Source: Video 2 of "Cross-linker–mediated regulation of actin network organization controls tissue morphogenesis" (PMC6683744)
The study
The authors film cellularization in living early Drosophila embryos, when the plasma membrane grows inward between the nuclei at the embryo surface and separates them into cells. They test how the layout of the actomyosin network at the leading edge of the ingrowing membrane, and the proteins that cross-link actin, relate to contraction.

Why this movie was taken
It is the control embryo, the reference for mutant and knockdown embryos filmed the same way. The embryo expresses Sqh::mCherry (grayscale), a tagged myosin regulatory light chain that reports myosin-II. Confocal imaging. Upper panel: top view at the level of the basal actomyosin network; the paper calls the dark holes in it basal openings. Lower panel: sagittal section of the embryo; elsewhere the paper infers the position of nuclei from areas lacking myosin-II signal. The number and bracket at top left give the ingression depth of the cellularization furrow in µm. Frames every 1.5 min, with the time printed at top right. Scale bars 20 µm.

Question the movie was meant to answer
What do the shape, size and arrangement of the basal myosin-II network look like over the course of cellularization in a control embryo, and do they change with furrow depth?

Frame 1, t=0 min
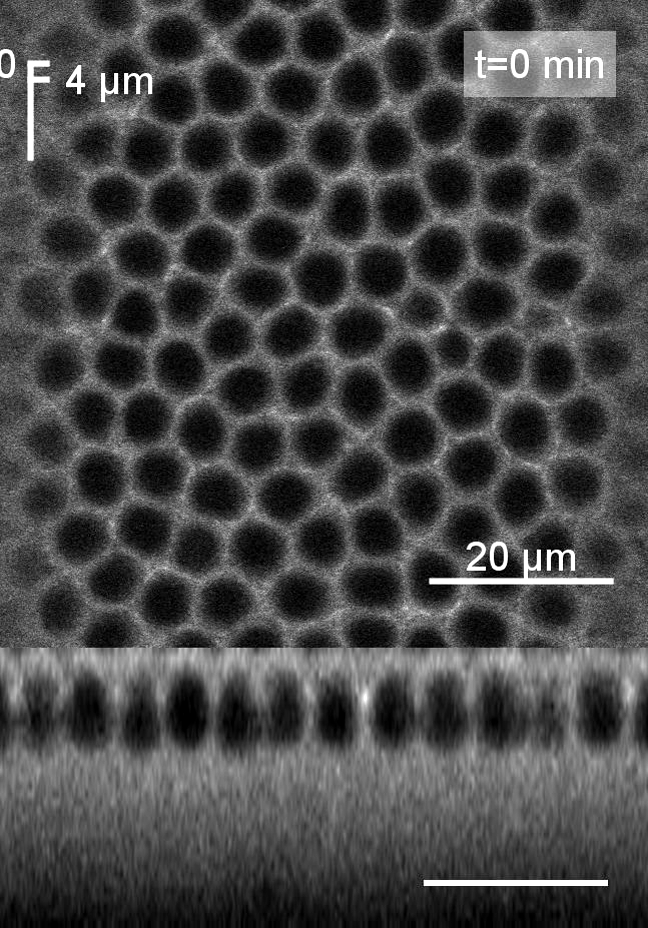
The embryo is still a syncytium early in cellularization: a single layer of nuclei shares one cytoplasm beneath the surface, and plasma membrane has begun to grow down between them. In Drosophila, new membrane is delivered by vesicle traffic while actin, myosin-II, septins and anillin gather at the furrow tips. There they link into a continuous network that later resolves into rings, whose constriction narrows each cell's base. Actin cross-linkers set how filaments are connected, and so how motor force becomes contraction. This control embryo supplies the normal sequence of network shapes against which perturbed embryos can be judged.

The furrows are already about 4 µm deep, so clock zero is not the true onset; another control in this study, filmed from 0 µm, stood at 4 µm at 8 min. Sqh::mCherry reports mostly diffuse cytoplasmic myosin, which also fills the cytoplasm beneath the nuclei. Thin, slightly brighter strands between neighbours are probably an early, weak network at the furrow tips, and the sagittal section shows one bright spot of it high between two nuclei. The rounded dark areas match the upright ovals in that section, so at this depth they are largely nuclei excluding myosin rather than constricted basal openings. Their roundness therefore says little yet about tension. A few are only about half as large in area, probably because those nuclei are smaller or sit at a different height.

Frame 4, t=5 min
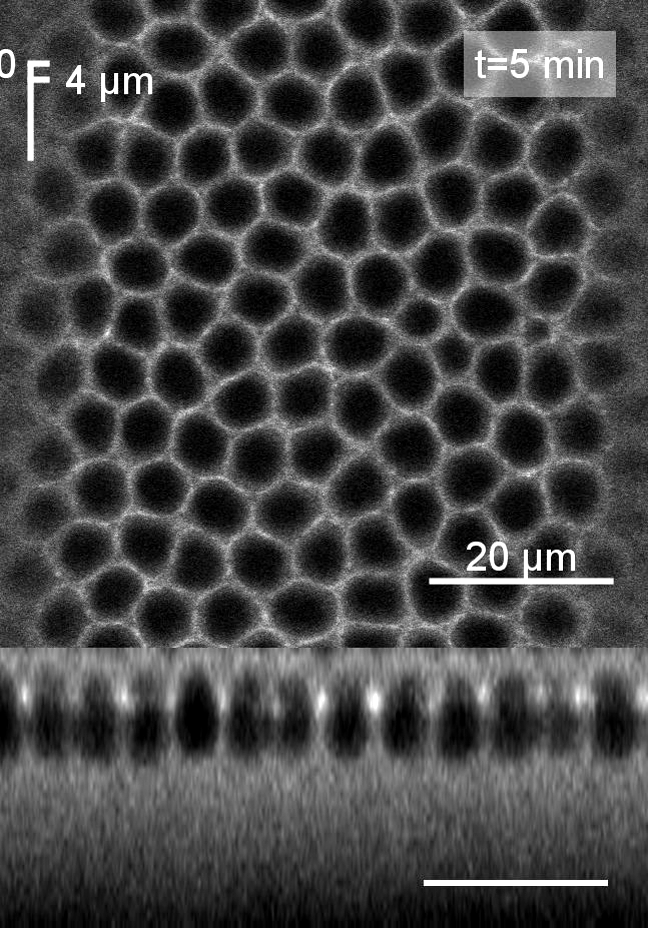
Myosin-II is concentrating at the furrow tips and assembling the contractile network while the furrows stay about 4 µm deep. In the sagittal section one bright Sqh spot has become several, high between neighbouring nuclei, and the spots brighten over successive minutes. From above, the broad haze between nuclei sharpens into narrow, linked borders. Where this myosin comes from is not shown. In other fly embryos, tension-driven flow along the cortex first carries myosin to the tips and narrows the borders, and later myosin joins directly from the cytoplasm, a step that needs Slam (PMC4958320). Slam and RhoGEF2 activate Rho1 there, promoting actin assembly and myosin activation; either route could operate here.

The outlines shift from round toward polygonal, with straighter edges meeting at corners, as expected if the filaments now pull along shared borders between cells. Close packing of the nuclei could contribute. The openings do not shrink, so ring constriction has not begun. Assembly precedes measurable ingression, consistent with the slow early phase known in *Drosophila*. Grayer patches where several units meet suggest that the network is still loosely organised there.

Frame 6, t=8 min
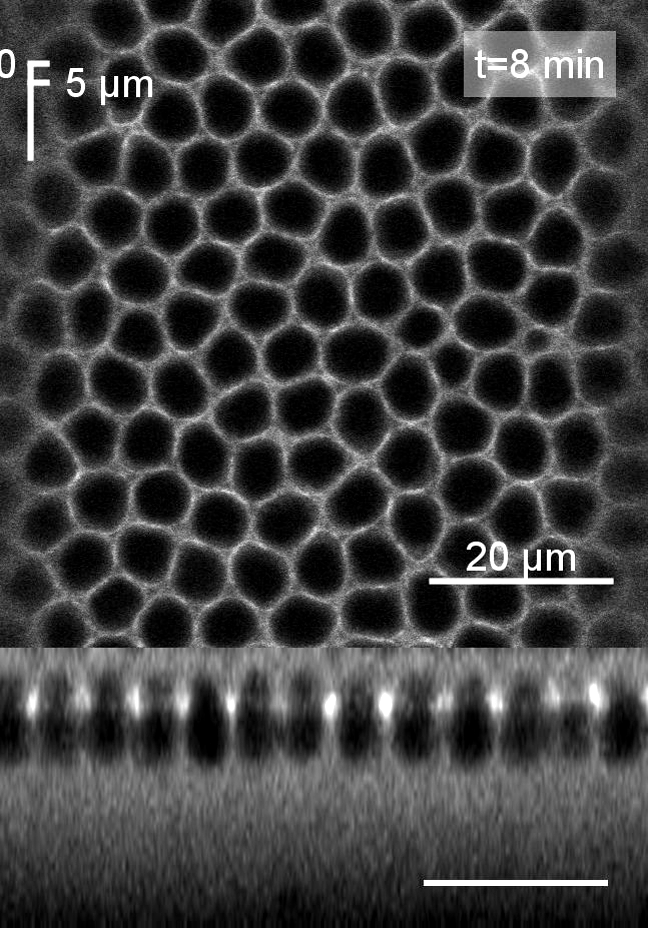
Myosin-II keeps loading onto the furrow tips as ingression slowly starts: furrow depth goes from 4 to 5 µm only at the end of these 3 min. In the sagittal section the existing Sqh spots brighten, and more gaps between nuclei now carry one. All the spots sit at nearly the same height, still beside the upper part of the nuclei, so the front advances as a coordinated sheet. Slow entry despite rising myosin fits earlier work suggesting that membrane delivery, rather than motor force alone, helps set the pace.

From above, myosin sharpens into thin lines hugging each dark area, many of which have straight sides and pointed corners. This suggests tension along shared edges, although neighbouring nuclei could also shape them. Grayer myosin persists where several units meet, so separate rings have not resolved. The dark areas, most of the small ones included, widen by roughly a tenth in area as the borders between them narrow from about 1.5 to 1.3 µm. Border narrowing is known to accompany early myosin assembly in flies (PMC4958320). Motor accumulation is therefore compacting the shared borders without constricting the openings, probably because neighbouring units pull against one another while nuclei still fill the spaces.

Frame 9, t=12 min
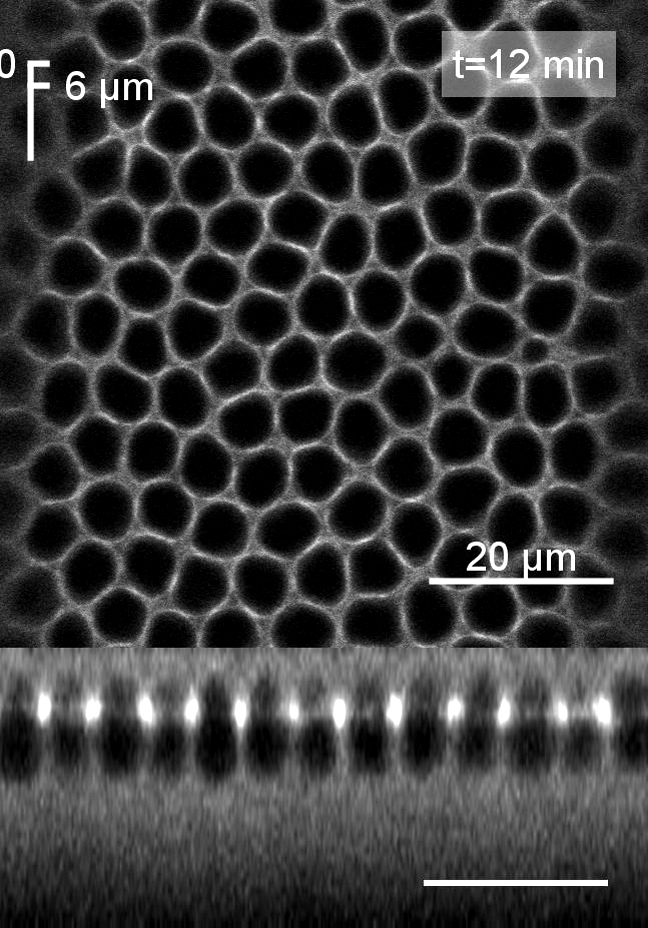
The network is completing its assembly and its units begin to round up, with myosin-II now concentrated at nearly every furrow tip in the section. Gaps that held weak or no Sqh spots at 8 min fill in by about 9 min, and the spots then spread and look more alike, although most are now too bright for the display to show further gains. Continued Rho1-driven recruitment probably explains this. The diffuse cytoplasmic pool remains, so much myosin is still unassembled. The tips stay level with one another and creep inward only from 5 to 6 µm, so ingression is still in its slow phase and coordinated between neighbours.

From above, smoother, continuous myosin lines edge each dark area, and wider junctions show lines around grayer material. Myosin on the shared sides has become clearly brighter than at these junctions. Corners soften: the study's own scoring of part of this embryo marks many units as angular at 4 µm but few at 6 µm. Straight-sided units remain, and neighbours still share a single line along most sides, so the network has not separated into free rings. The openings do not shrink. The tips still lie beside the nuclei, so nuclear shape probably contributes, and the network may carry tension without net constriction.

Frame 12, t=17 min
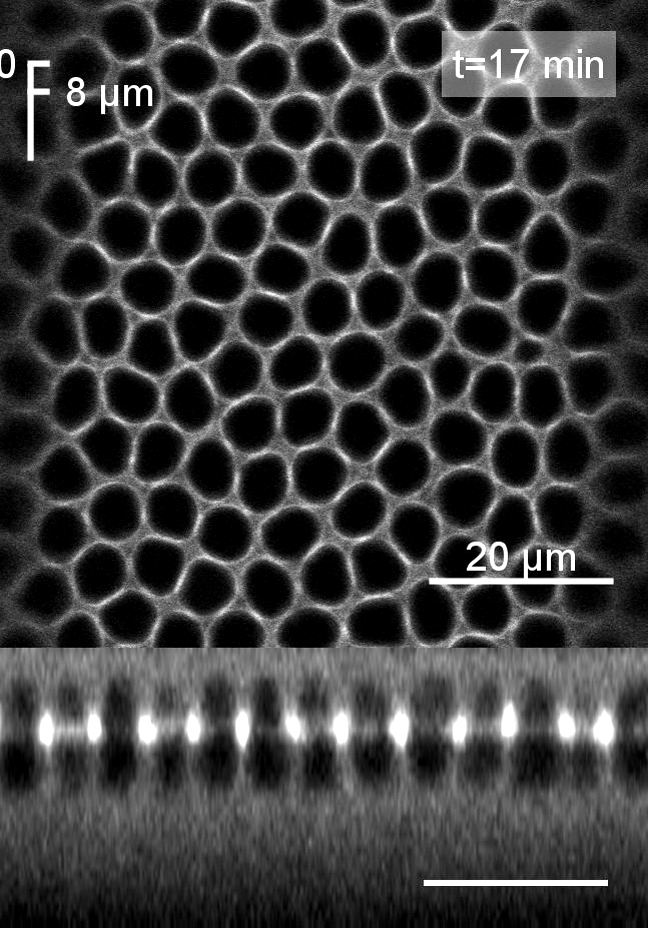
The network passes from a polygonal mesh to mostly rounded units while the furrow front starts to advance faster: ingression goes from 6 to 8 µm in about 5 min, roughly as far as in the first 12 min. From above, most corners smooth out around 7 µm, each opening gains a continuous curved rim, and grayer pockets remain where several units meet. A minority keep straight sides or a blunt corner. Myosin is brightest where two rims press together as one line, so these are rounded units still joined side to side. In other fly embryos too, the network reorganises into individual rings while it still surrounds the nuclei (PMC4958320). Rounding suggests that tension begins to run around each opening rather than mainly along shared sides, though only shape shows it here.

The Sqh spots become broader and descend together, now about midway down the nuclei, whose lower ends also reach deeper. Steady membrane supply probably still governs the pace. Faint Sqh bands between some neighbouring tips become clearer. They cross the paler nuclear shadows, where the section probably clips a nucleus and runs along a network edge, so they show that the tips are parts of one linked sheet, not that myosin crosses the nuclei.

Most openings lose only about 4% of their area, half of it explained by closer spacing, so rounding precedes strong constriction.

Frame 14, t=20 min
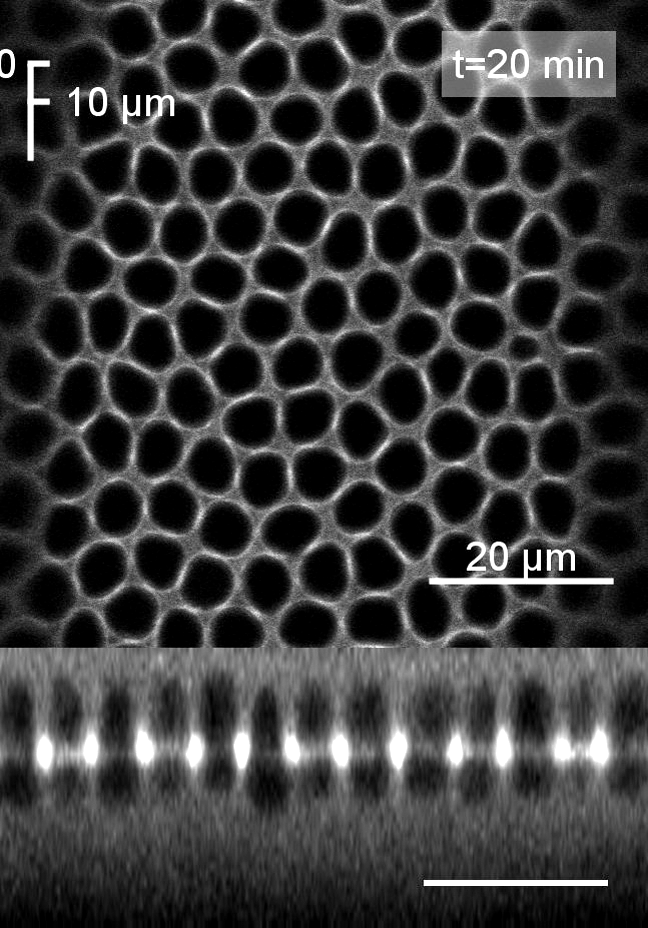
The furrow front keeps up a faster pace, advancing about 1 µm per frame, from 8 to 10 µm in roughly 3 min. The Sqh spots stay level as they pass into the lower half of the nuclei, whose lower ends appear to extend slightly deeper. Fly nuclei are known to elongate along this axis during cellularization.

From above, the units remain mostly rounded, with only a few blunt corners. Myosin is not spread evenly around them: it stays about one and a half times brighter where two rims meet than in the gray junctions, and only a slight overall dimming appears. Neighbours therefore remain coupled along shared arcs even though their outlines are ring-like. Nearly all openings become slightly smaller, by about 5% in area, and borders widen a little. Closer spacing explains about half of that, because the outer units draw slightly toward the centre, probably as the network comes to lie on a smaller radius inside the curved embryo. The rest may be the first gentle ring constriction, but the tapering lower nuclei could also narrow these spaces.

The tiny opening remains open and slightly enlarges while its neighbours narrow, so it is not being squeezed shut.

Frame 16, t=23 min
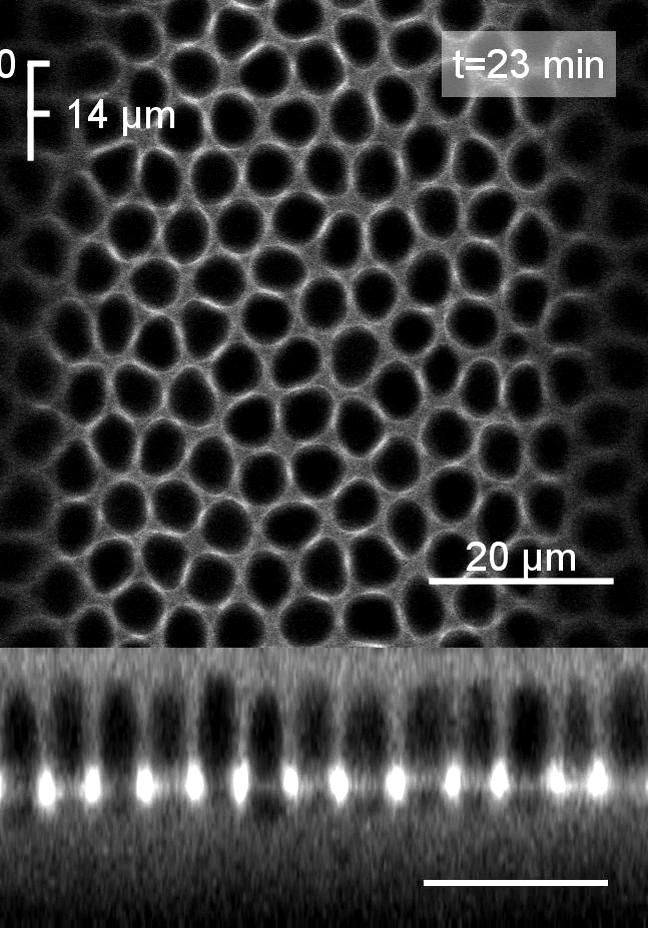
The furrow front is entering its fast phase, going from 10 to 14 µm in 3 min, about twice its recent pace. The myosin-II tips stay level and arrive near the bottoms of the nuclei, which barely move: only small dark remnants of nuclei remain below the front. In fly embryos, ingression is known to switch from a slow to a fast phase during cellularization (PMC5786337), probably because of faster membrane supply and freer passage beyond the nuclei. The Sqh spots in the section are too bright for the display to show whether they gain motor. From above the myosin rims do not brighten and even dim slightly, so nothing here points to extra recruitment as the cause of the acceleration, although depth or bleaching could hide it.

From above, borders and the grayer junctions between units widen, and every tracked opening becomes smaller, by about 13% in area, while most stay rounded. Closer spacing accounts for only about a third of this. The remainder may be early constriction, but tapering nuclear ends could also cause it. Once the front clears the nuclei, opening shape should report network mechanics more directly.

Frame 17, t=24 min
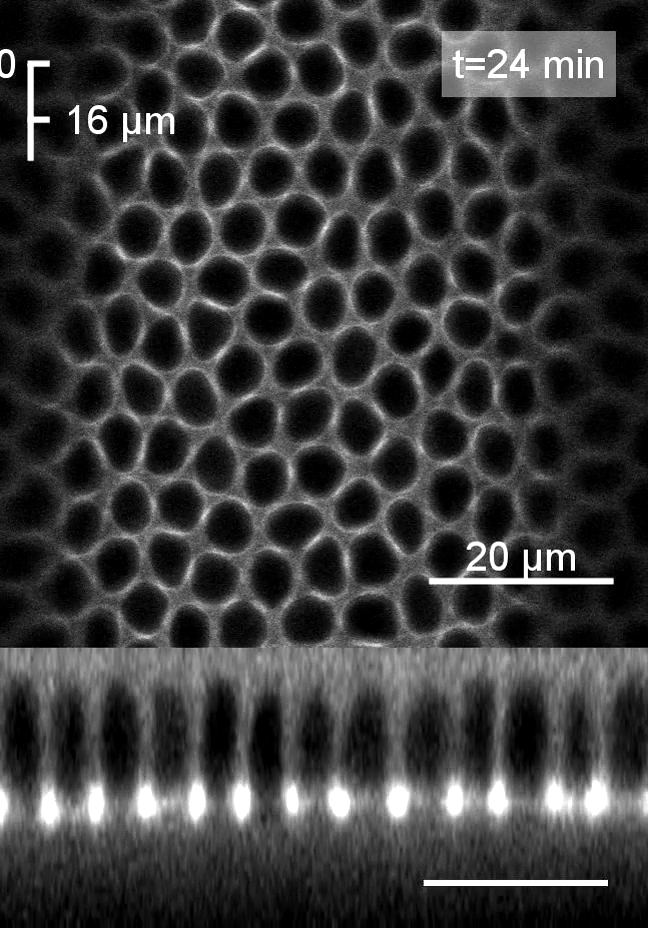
The furrow front is just clearing the nuclei, and its fast phase continues: furrow depth goes from 14 to 16 µm in a single frame. The Sqh spots descend together, still level, to the lower ends of the nuclei. The dark remnants below the front have almost gone, and gray cytoplasm now lies beneath most tips. The spots are too bright for the display to show any added motor, and from above the rims become no brighter, so faster membrane delivery remains the likelier driver of the speed.

From above, the openings narrow by about 9% in area within this one frame, and the borders between them widen even though their centres draw closer. Closer spacing explains only about a third of the loss. Gentle ring constriction is therefore likely to be adding to it, although the tapering ends of the last nuclei could still contribute. Openings also become slightly more oval, while a few keep the angular outline they had a frame earlier. Myosin still lines each opening unevenly, with gray material between neighbours, so the network remains linked rather than split into free rings. Shapes that persist as the nuclei drop out of this plane suggest that the network itself helps hold them. Outer units again draw toward the centre, as expected at a smaller radius.

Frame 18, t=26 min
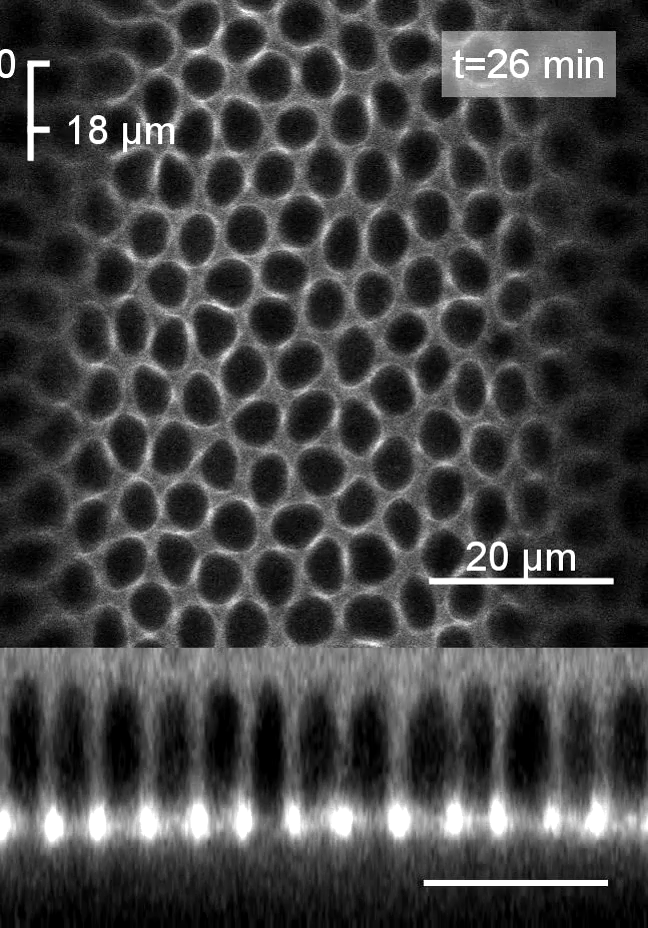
The furrow front has passed the nuclei and keeps its fast pace, going from 16 to 18 µm in one frame. The myosin-II tips, still level, sit just below the nuclear ends, and a gray Sqh band now runs between them. The interiors of the openings turn from black to dark gray, as expected if cytoplasm carrying unassembled myosin replaces nuclei in this plane. Opening shape should now report mainly on the network.

From above, most openings are about 6% smaller and become more oval rather than rounder; their long axes line up with one another, across the direction in which outer units converge most. Uneven convergence on a curved surface could produce both this shared stretch and most of the shrinkage, because unit spacing tightens almost as much and the borders between openings do not widen in this frame. Ring constriction may add a little, now that nuclei no longer fill the openings. A few angular units with bright straight edges persist, including a nearly triangular one, so some tension still runs along sides shared between neighbours.

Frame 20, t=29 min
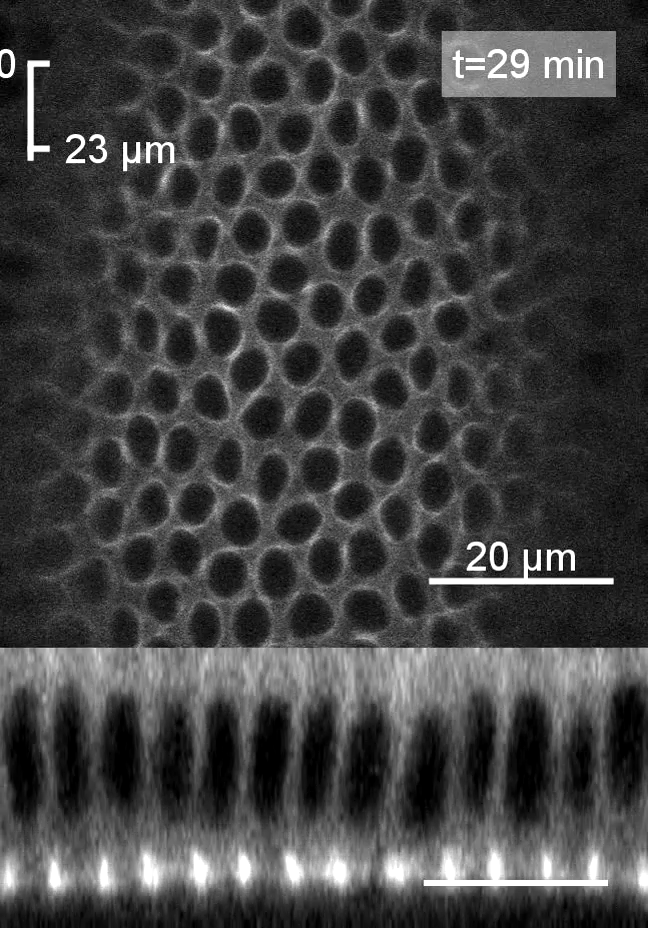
The furrow front is now well beyond the nuclei and still fast, going from 18 to 23 µm in about 3 min, and the basal rings are probably constricting. The Sqh tips descend together, leaving a band of gray cytoplasm beneath the nuclei, whose lower ends sink by only about 2 µm. The front therefore moves ahead of the nuclei, enclosing cytoplasm as it nears the dark, probably yolk-rich interior.

From above, every tracked opening becomes smaller, losing about a fifth of its area. Gray borders widen even as unit centres draw closer; a smaller radius alone should narrow both, and tighter spacing accounts for less than half of the loss, so ring contraction now explains the shrinkage better. An angular, nearly triangular opening loses its corners, which suggests that tension increasingly runs around each ring. Most openings are nevertheless oval, and slightly more so than before, with long axes aligned across the direction of strongest convergence. Some bright arcs persist where neighbours meet.

Sqh outlines dim and the spots narrow, but depth and bleaching could cause this, so it does not establish myosin loss.

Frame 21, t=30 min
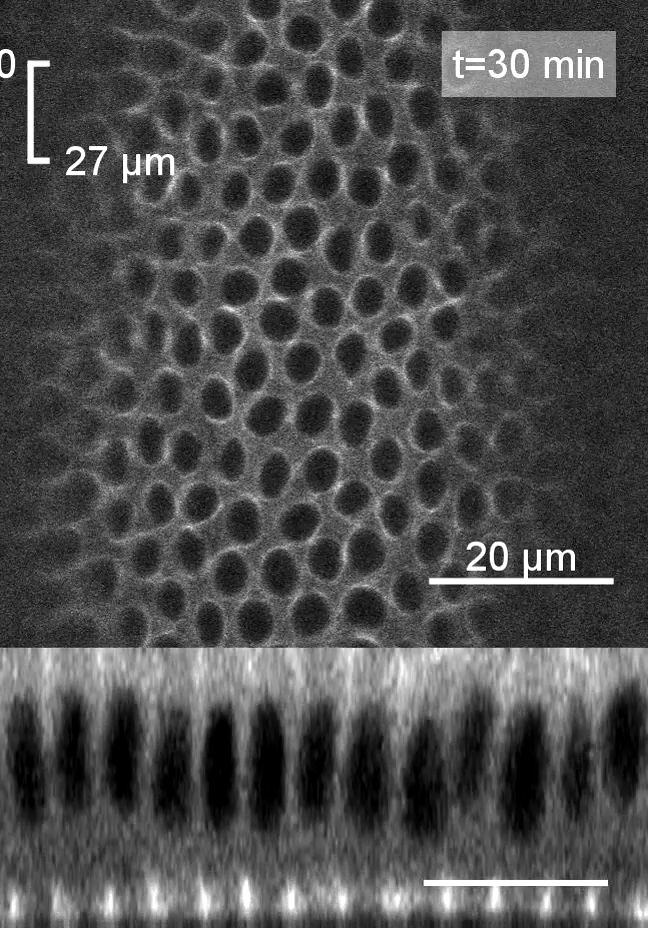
The furrow front makes its largest single step so far, from 23 to 27 µm, and the basal rings constrict faster than in any earlier step. The Sqh tips descend level with one another toward the dark interior, but the nuclei sink only about 1 µm, so the band of enclosed cytoplasm beneath them lengthens. This deepens the future cells and leaves a narrower connection through each base to the yolk.

From above, every tracked opening shrinks, losing nearly a fifth of its area in 1.5 min, and the gray material between them widens. Unit spacing tightens by only about 6% in area, so ring contraction dominates, although outer units do draw inward. The openings are mostly oval with smooth rims. Two rims can now be told apart between more neighbours than before, as expected of individual rings, yet arcs of brighter myosin persist where some meet, so the rings probably remain mechanically coupled. None of the openings in focus closes.

Sqh spots in the section dim, but the rims seen from above do not, and the cytoplasm above the nuclei looks brighter, so depth or image scaling may alter these levels. Constriction need not require rising myosin: in other fly work, cofilin, anillin and septin affect late constriction more than myosin-II does (PMC8081525).

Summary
Cellularization divides a syncytium by growing membrane between its nuclei, with a linked actomyosin network at the furrow tips. Early on (0–12 min, 4–6 µm), Sqh concentrated at nearly every tip, borders narrowed, and dark areas that first followed round nuclei became polygonal openings without shrinking. Around 11–15 min (6–7 µm) most corners smoothed, giving rounded units still joined along shared arcs while the level front lay beside the nuclei. The front then sped up, from about 1 µm per frame at 17–20 min to 2 µm or more from 21 min, cleared the nuclei by 24–26 min (16–18 µm) and reached 27 µm at 30 min. Nuclei sank far less, so the front enclosed cytoplasm beneath them. Membrane supply probably sets much of this pace, as other fly work suggests. Openings narrowed gently from about 17 min and strongly during the fast phase: median area fell from about 24 to 22 µm² by 20 min, 16 µm² at 26 min and 10 µm² at 30 min. Borders widened overall, which favours ring constriction, although a smaller radius inside the embryo contributes. Openings in focus were still open at the end.

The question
The control network changes with furrow depth. At 4–5 µm it is a closely packed, linked polygonal mesh of large openings. By about 7 µm most openings are rounded, with gray pockets at the junctions and myosin brightest where neighbouring rims meet; the study's own scoring of part of this embryo agrees. Rounding thus comes before most of the narrowing. From about 10 µm openings shrink and borders widen, and by 18–27 µm they are small, smooth, aligned ovals, with neighbouring rims increasingly distinct. The arrangement stays orderly, without general tearing or closure.

The movie answers clearly for the overall sequence, but only partly for contraction: before about 26 min nuclei help define the openings, and curvature also reduces their size. Tension, cross-linking and final closure are not shown.

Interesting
1. Spacing shrinks unequally. Between 20 and 30 min units converge by about 20% across the top view but only about 6% along the other axis, while tip spacing in the section falls by about 4%. Openings become oval with long axes along the less-converging direction. Curvature around the embryo's circumference could explain both. Yet opening area falls by about 54% while area per unit falls by only about 25%, so spacing alone is not enough. Moderately sure; test by measuring on a curved three-dimensional surface.

2. Narrowing proceeds without brighter rims. Myosin rim contrast from above peaks near 17 min and falls by nearly half by 29 min, while openings keep shrinking. Actin disassembly or cross-linking might sustain this, but depth and bleaching are equally plausible, and the section spots are too bright to measure for most of the movie. Low confidence; test with a co-imaged membrane marker, bleaching correction and acute myosin inhibition at this stage.

3. Small units catch up partly. Two openings that began at about half their neighbours' area grew to about 70% by 17 min and then shrank with the others, keeping roughly 70–80%. A tiny one stayed small and open until it left focus near the edge of the view. Small or displaced nuclei could explain this, or neighbours may share out space mechanically. Low confidence; test with a histone marker and laser cuts to shared edges.

